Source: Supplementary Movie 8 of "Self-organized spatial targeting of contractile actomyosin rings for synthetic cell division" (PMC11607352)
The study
The authors build cell-free giant unilamellar vesicles (GUVs, lipid-bounded compartments) enclosing purified actin, the crosslinker fascin, the motor myosin II and the bacterial MinDE proteins, and test how these systems act together on actin arrangement and vesicle shape.

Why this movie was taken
It is the control without Min proteins for phase-separated GUVs, whose membrane separates at room temperature into liquid-ordered and liquid-disordered domains. Actin is linked to the membrane through biotin. Many vesicles are seen in one field, in four panels, left to right: green, magenta, green and magenta merged, and brightfield. Magenta is taken to be fluorescent (ATTO647) actin. Green outlines the vesicles and is probably a lipid dye, since MinD should be absent, but the available text does not confirm this. Exact protein amounts for this movie are not given either. The printed clock (hh:mm:ss) runs from 0 to 3:10:05 over 101 frames, about 114 s apart if evenly spaced. Scale bar 20 µm.

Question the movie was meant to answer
Without Min proteins, what happens over time, if anything, to the shape of the vesicles and their membranes?

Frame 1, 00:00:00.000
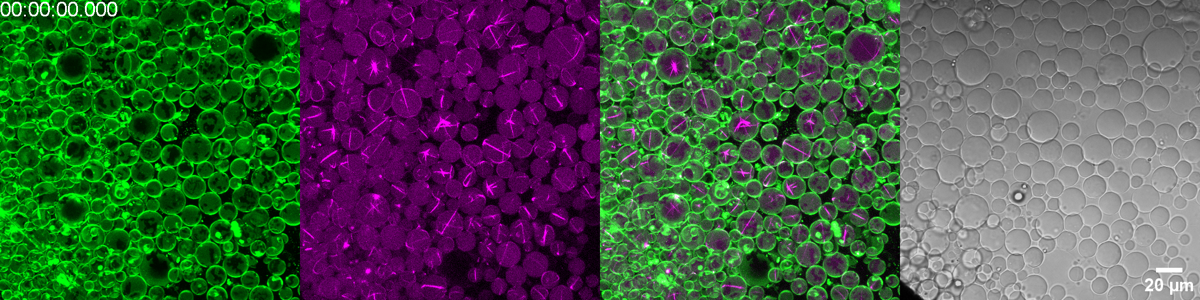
These giant vesicles are stripped-down cell models: a lipid membrane encloses actin, and no Min proteins are meant to be present. Fascin packs actin filaments into stiff, parallel bundles, biotin links tie actin to the membrane, and myosin II, if included here, would slide filaments and generate tension. The lipids separate into a tightly packed liquid-ordered phase and a looser liquid-disordered one. Line tension at the boundary between them favours domain merging and can make a domain bulge if the vesicle has spare membrane. In other work, MinDE waves on the membrane can move membrane-bound cargo and deform vesicles, so this control asks what actin, its linkers and the domains do by themselves.

At the start, bundling is already well advanced. Many vesicles hold straight rods, some hold star-like clusters, possibly gathered by myosin, and others hold bundles bent along the rim or closed into a loop, including the largest vesicle. A diffuse actin signal between them is probably unbundled actin. Most vesicles are round. A few rods reach or slightly pass the rim, so a thin membrane sleeve there is possible, but brightfield shows no spike. Two large, patchy membranes contain no diffuse actin and have almost no brightfield contrast, so they have probably lost their contents already. Dark, irregular membrane areas on many vesicles fit lipid domains that exclude the probable dye.

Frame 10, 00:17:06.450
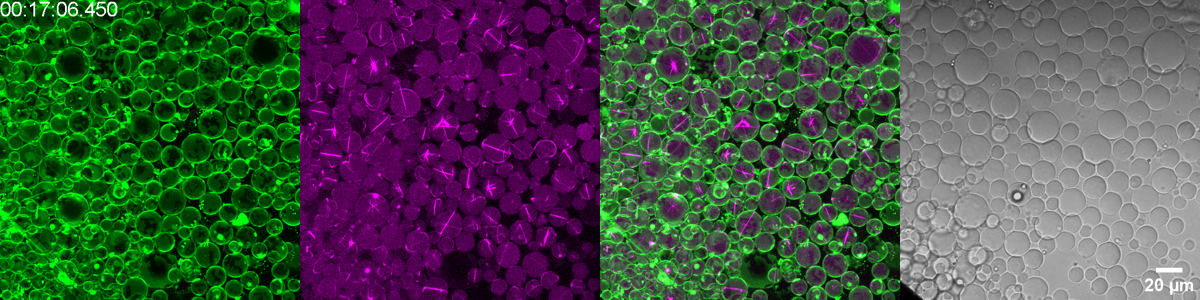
The vesicles hold their shape through these 17 minutes. Their outlines stay round, or gently flattened where neighbours press together, and I see no sustained budding or furrowing. Actin bundling appears close to a steady state: the large star-like cluster and the longest rods persist, while some bundles in small vesicles change angle. In one of these a loop of actin, open at first, turns edge-on into a single bright line, which fits thermal turning of the bundle or of the whole vesicle. With no progressive gathering of bundles, any myosin present is not producing visible net contraction.

The probable lipid domains also persist. Dark membrane patches shift slightly but keep ragged outlines, and one vesicle, which also holds a compact multi-armed actin cluster, keeps a thin, V-shaped dark mark. Free liquid domains usually round up and merge to shorten their boundaries, within about 10 minutes in one study of bare vesicles, whereas branched actin grown on the domains stopped the merging (PMC12499385). Biotin-linked actin may likewise be pinning domains here, though these bundles are a different kind of network. The bright lipid clump outside the vesicles changes outline without deforming its neighbours.

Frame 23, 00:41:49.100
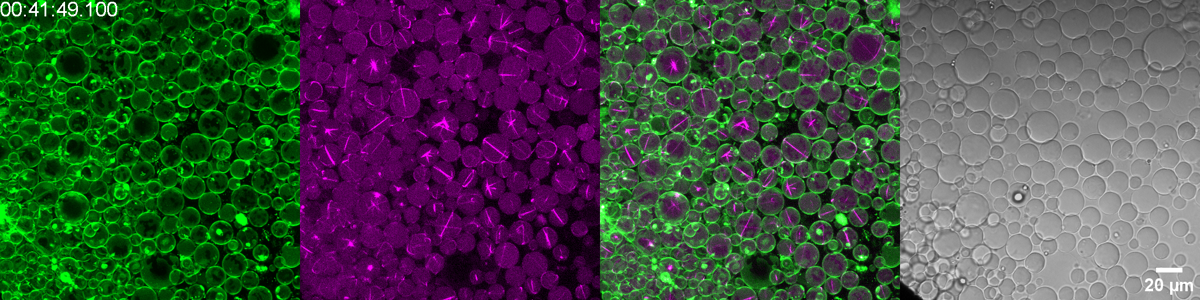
The vesicles remain mechanically quiet for another 25 minutes. Their outlines stay round, or flattened only at contacts, with no lasting bud or furrow. Small gaps between neighbours open and close as whole vesicles shift, which is passive repacking. The long actin rods and large star-like cluster also persist without progressive shortening or gathering, consistent with fascin holding the bundles together and little net force reaching the membrane.

The probable lipid domains keep dark, lobed or ragged patches instead of relaxing into discs, and the V-shaped mark is still present. Such slow relaxation strengthens the case for restraint, probably by biotin-linked actin, although very viscous ordered domains could do the same. Meanwhile, bright lipid bodies inside some vesicles shift position, so at least some interiors still allow movement.

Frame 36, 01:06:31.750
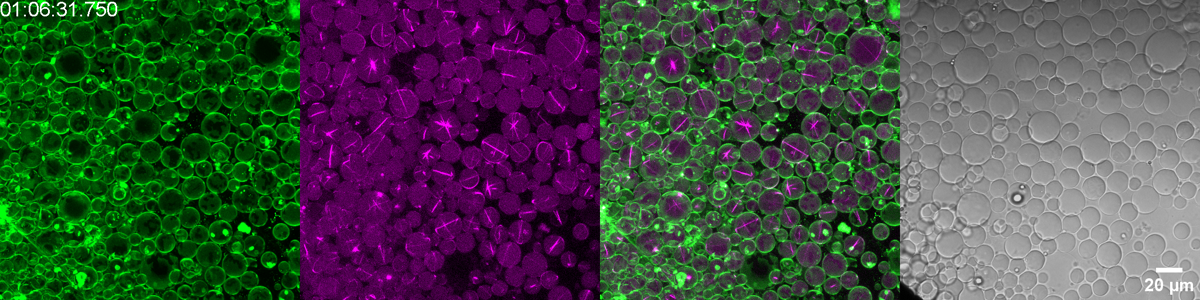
Several vesicles fail within about six minutes, in two different ways. Two well-separated vesicles, one beside the external lipid clump between 0:47 and 0:51 and one near the central gap between 0:51 and 0:53, lose their diffuse actin and their brightfield contrast, yet keep a closed-looking, patchy membrane and the actin rod inside. This is what a pore would do: soluble actin and the dense solution leak out while a bundle many micrometres long stays trapped. Both emptied vesicles stay round, so losing the contents does not let the rod reshape the membrane.

A third vesicle in the crowded region, about 19 µm wide and holding smaller ones, collapses completely between 0:51 and 0:53. A tangle of bright lipid takes its place and its diffuse actin is lost. No bundle is seen pulling on it beforehand. Adjacent vesicles shift slightly into the space but stay round. In other work, light-driven lipid oxidation produces both transient pores and sudden collapse when a photosensitiser is present (PMC11481189); here osmotic stress, adhesion or light are all possible causes.

Elsewhere, rods and star-like clusters persist without net contraction, although the bundle signal has dimmed by roughly a tenth since the start. The probable domains keep lobed outlines, and thin straight dark marks remain, rotated, in the vesicle that showed the V.

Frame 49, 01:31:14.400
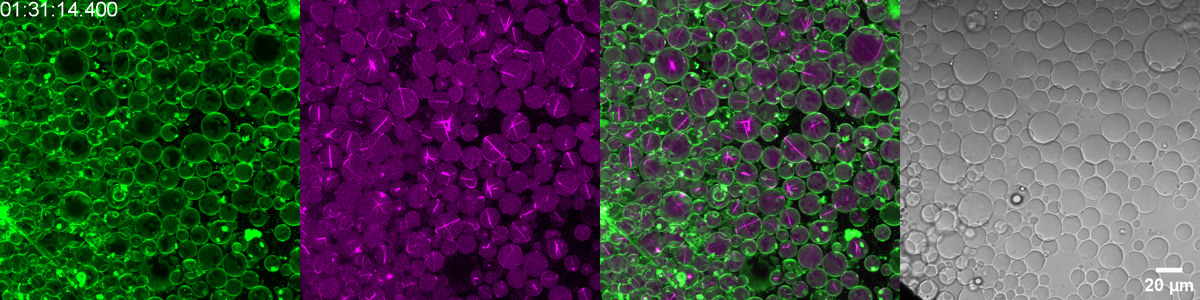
One vesicle now takes a lasting angular shape. It lies against the large, empty patchy membrane, and until 1:06 its actin bundle showed only as a short rod pointing inward from the rim. Between about 1:07 and 1:14 the bundle comes to lie along that side, and brightfield shows the same side flattened, with a corner where the bundle bends. The stiff bundle may be holding the membrane straight there, or the vesicle was already slightly oval and has simply turned; pressure from its neighbours could also contribute. Other vesicles remain round or contact-flattened, without buds or furrows.

The emptied vesicle beside the central gap now goes too. Its dim membrane and trapped rod are still present at 1:18, are fading at 1:24, and are gone by 1:31, leaving a wider gap. After losing its contents it either broke up or left the optical section; its neighbours stay round.

The large star-like cluster shows more open, Y-shaped arms, probably from turning, with no sustained gathering. Most probable domains keep lobed outlines, still consistent with restraint by linked actin or a viscous ordered phase. The V-shaped mark is no longer clear, so its vesicle may have rotated or the boundary relaxed.

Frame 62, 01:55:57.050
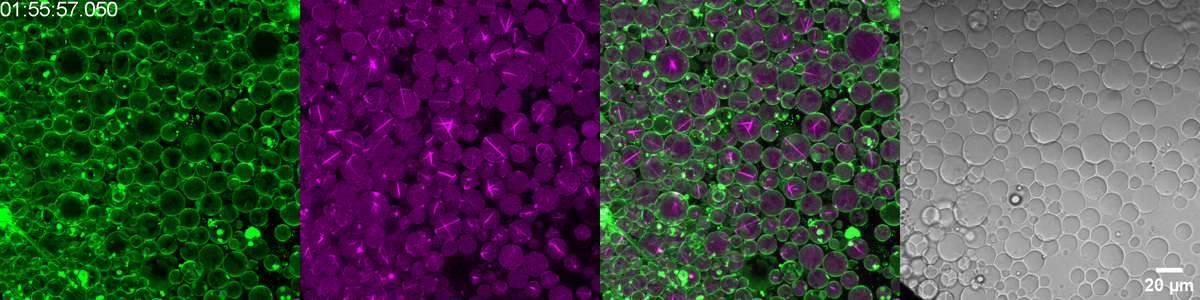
The vesicles remain mechanically stable, now nearly two hours in: most outlines stay round or contact-flattened, the one angular vesicle keeps its flat side with the bundle along it, and no furrow or bud develops. The actin bundles move without contracting. One long rod near the crowded region swings from steep to more oblique while staying straight and broadly similar in length, which fits passive turning of a stiff fascin bundle or its whole vesicle. The large star-like cluster keeps separate arms instead of collapsing into a compact focus, so there is still no sign of net myosin-driven gathering. Bundles are, however, dimming: their summed signal is about a fifth below its starting level, while the diffuse actin signal has hardly changed.

The vesicle bordering the central gap shows a broader dark membrane region above its own star-shaped actin cluster. Domains may have merged there, but vesicle rotation or a shifted optical section could produce the same view. Nearby vesicles retain small, separate dark patches, so domain coarsening is at most slow and local. At about 1:40 two vesicles beside the gap move aside and widen it, which is passive repacking; fine lipid specks come and go there, probably drifting debris.

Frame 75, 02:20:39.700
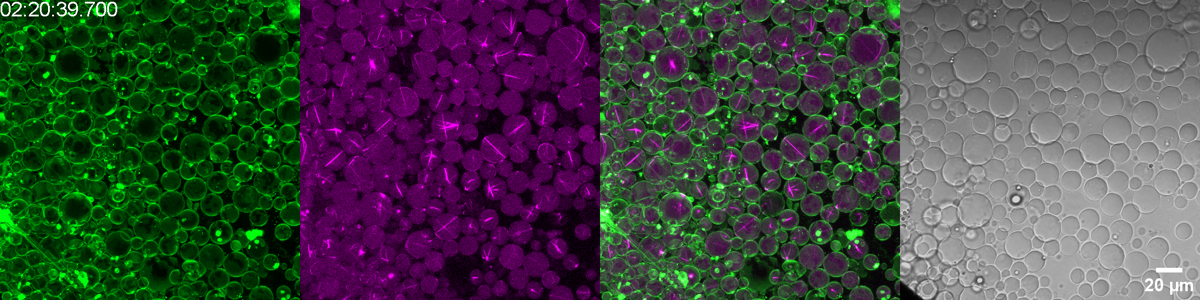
Another vesicle empties without collapsing. Between 2:17 and 2:19 one about 19 µm wide loses its diffuse actin and its brightfield outline together, while its labelled membrane stays round and faint actin threads remain inside. A pore that lets soluble actin and dense solution escape explains this better than rupture. The emptied vesicle does not fold or constrict, and its neighbours are undisturbed. Other outlines remain round or contact-flattened, apart from the one angular vesicle, and no bud or furrow develops.

The bundles keep losing signal, now roughly a quarter below the start. A rod that crosses one vesicle and ended at or just past its rim has faded to less than half, although that vesicle stays in view and keeps its diffuse actin. Partial disassembly, bleaching of bound actin and turning out of the section are all possible. The large star-like cluster alternates between open and foreshortened views and ends with its arms spread sideways, and the star beside the central gap now appears almost as a single line, which could be the same kind of turning.

The large patchy membrane keeps lobed dark areas, and smaller neighbours keep separate patches, so the probable domains show no general coarsening.

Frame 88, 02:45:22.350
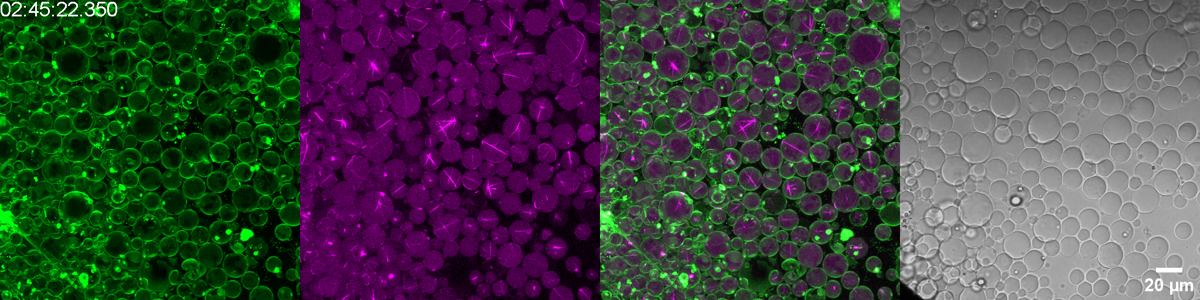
The intact vesicles still hold their shape, round or contact-flattened apart from the one angular vesicle, with no developing bud or furrow. Another small vesicle, about 11 µm wide, is lost near the crowded region: its brightfield outline disappears between 2:28 and 2:30, and its diffuse actin is gone by 2:32. A diffuse lipid cloud also appears in the central gap by about 2:24, is densest near 2:28, lingers at 2:32 and is nearly gone by 2:38. It carries no visible actin and no vesicle is seen breaking there, so it is probably loose lipid drifting through the optical section. The bordering vesicles neither deform nor visibly take it up.

The large star-like actin cluster narrows to almost a single line near 2:28, crossed by another arm, then shows separate oblique arms again. This recovery is further evidence for turning rather than contraction. The fading of bundles quickens: their summed signal is now about 40% below the start, while diffuse actin and image sharpness barely change. Simple bleaching would normally slow with time, so loss of filaments from the bundles is likely to contribute.

Several vesicles keep multiple dark membrane patches, so the probable domains still show no general coarsening.

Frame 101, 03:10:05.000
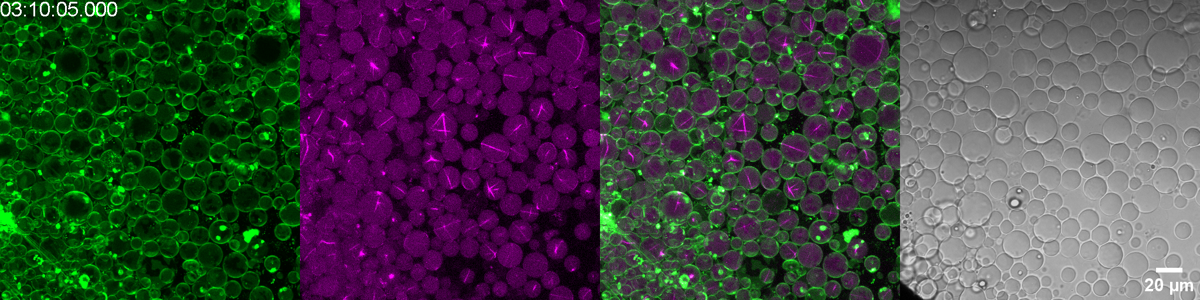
The vesicles finish the three hours without buds, furrows or constrictions. Most outlines remain round or contact-flattened, and the one vesicle with a bundle along its flat side is still angular. Actin, its membrane links and lipid domains therefore produce no general reshaping without Min proteins. Attributing any deformation to MinDE still needs a matching movie with Min.

The bundles end much weaker than they began. Their summed signal is about half its starting level, with the fastest loss in the last 50 minutes, and one rod that spanned much of its vesicle is nearly invisible, while diffuse actin stays almost constant. Partial disassembly probably contributes, although bleaching or settling out of the section cannot be excluded. The large star-like cluster ends as straight arms joined in an open triangle, resembling the one it showed at the start. A stiff framework that turns fits this better than myosin-driven collapse.

Several vesicles still carry multiple lobed dark patches, and the V-shaped mark is visible again in its vesicle, so these domains have not generally merged. Between neighbouring vesicles, a lipid plume spreads beside a compact patch from about 2:53 and persists to the end. A rupture outside the section is possible, but the neighbours stay round.

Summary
These vesicles are stripped-down cell models in which fascin packs actin into stiff bundles, biotin links tie actin to the membrane, and lipids separate into domains. Bundles were already formed at 0:00, as straight rods, stars, loops and rim-following arcs within diffuse, probably unbundled actin. Over 3:10, rods swung and the large star changed its view, including near 2:28, without collapsing, which fits turning better than contraction. Bundle signal nevertheless fell by about half, fastest in the last 50 minutes, while diffuse actin hardly changed. Partial disassembly probably contributed; bleaching and loss from the section remain possible.

Most vesicles stayed round or contact-flattened. One took a lasting flat side and corner along its bundle from about 1:10. Several failed. Two at 0:47–0:53 and one at 2:17–2:19 lost diffuse actin and brightfield contrast but kept their membrane and bundles, as expected for a pore. One of these disappeared by 1:31. Another vesicle collapsed into tangled lipid at 0:51–0:53, and a small one was lost at 2:28–2:32. Dark, lobed patches, probably lipid domains, persisted without general merging. Loose lipid appeared outside the vesicles at 2:24–2:38 and from 2:53 to the end.

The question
Without Min proteins, the vesicle population does not progressively change shape over three hours, and no bud or furrow develops. The exception is one angular vesicle, where a bundle, contact or turning could explain the shape. What changes is integrity: a few vesicles empty or collapse abruptly, with no bundle seen pulling first, and the emptied ones stay round. The movie answers the shape question well at this resolution, although one optical section could miss small or out-of-plane deformations. It answers the membrane question only partly: patches persist and shift, and in one vesicle beside the central gap they may have merged, but the dye is unconfirmed and vesicles rotate. Showing that MinDE causes deformation requires a movie with Min and the same actin architecture. In two other movies of this study (5 and 7), bundles run mainly along the membrane, unlike most rods and stars here.

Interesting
1. Emptied vesicles keep their bundles but lose diffuse actin. A pore seems to pass soluble actin and retain bundles. Light-driven lipid oxidation can cause pores or collapse when a photosensitiser is present (PMC11481189), but osmotic stress is also possible. Confidence in leakage is high, in its cause low. Vary light dose and osmotic balance, and add an independent soluble dye.

2. Bundles fade ever faster while diffuse actin stays steady. Strong 488 nm light can disassemble fascin bundles in vesicles (PMC7680900), and ATP depletion or bleaching could also act. Confidence is moderate for the fading, low for the cause. Compare vesicles imaged only at the start and end.

3. Probable domains keep lobed outlines instead of merging. Linked actin may pin them, as branched actin does elsewhere (PMC12499385), or the ordered phase may be very viscous. Confidence is low to moderate. Compare vesicles without biotin links or actin, using a known phase marker and three-dimensional imaging.

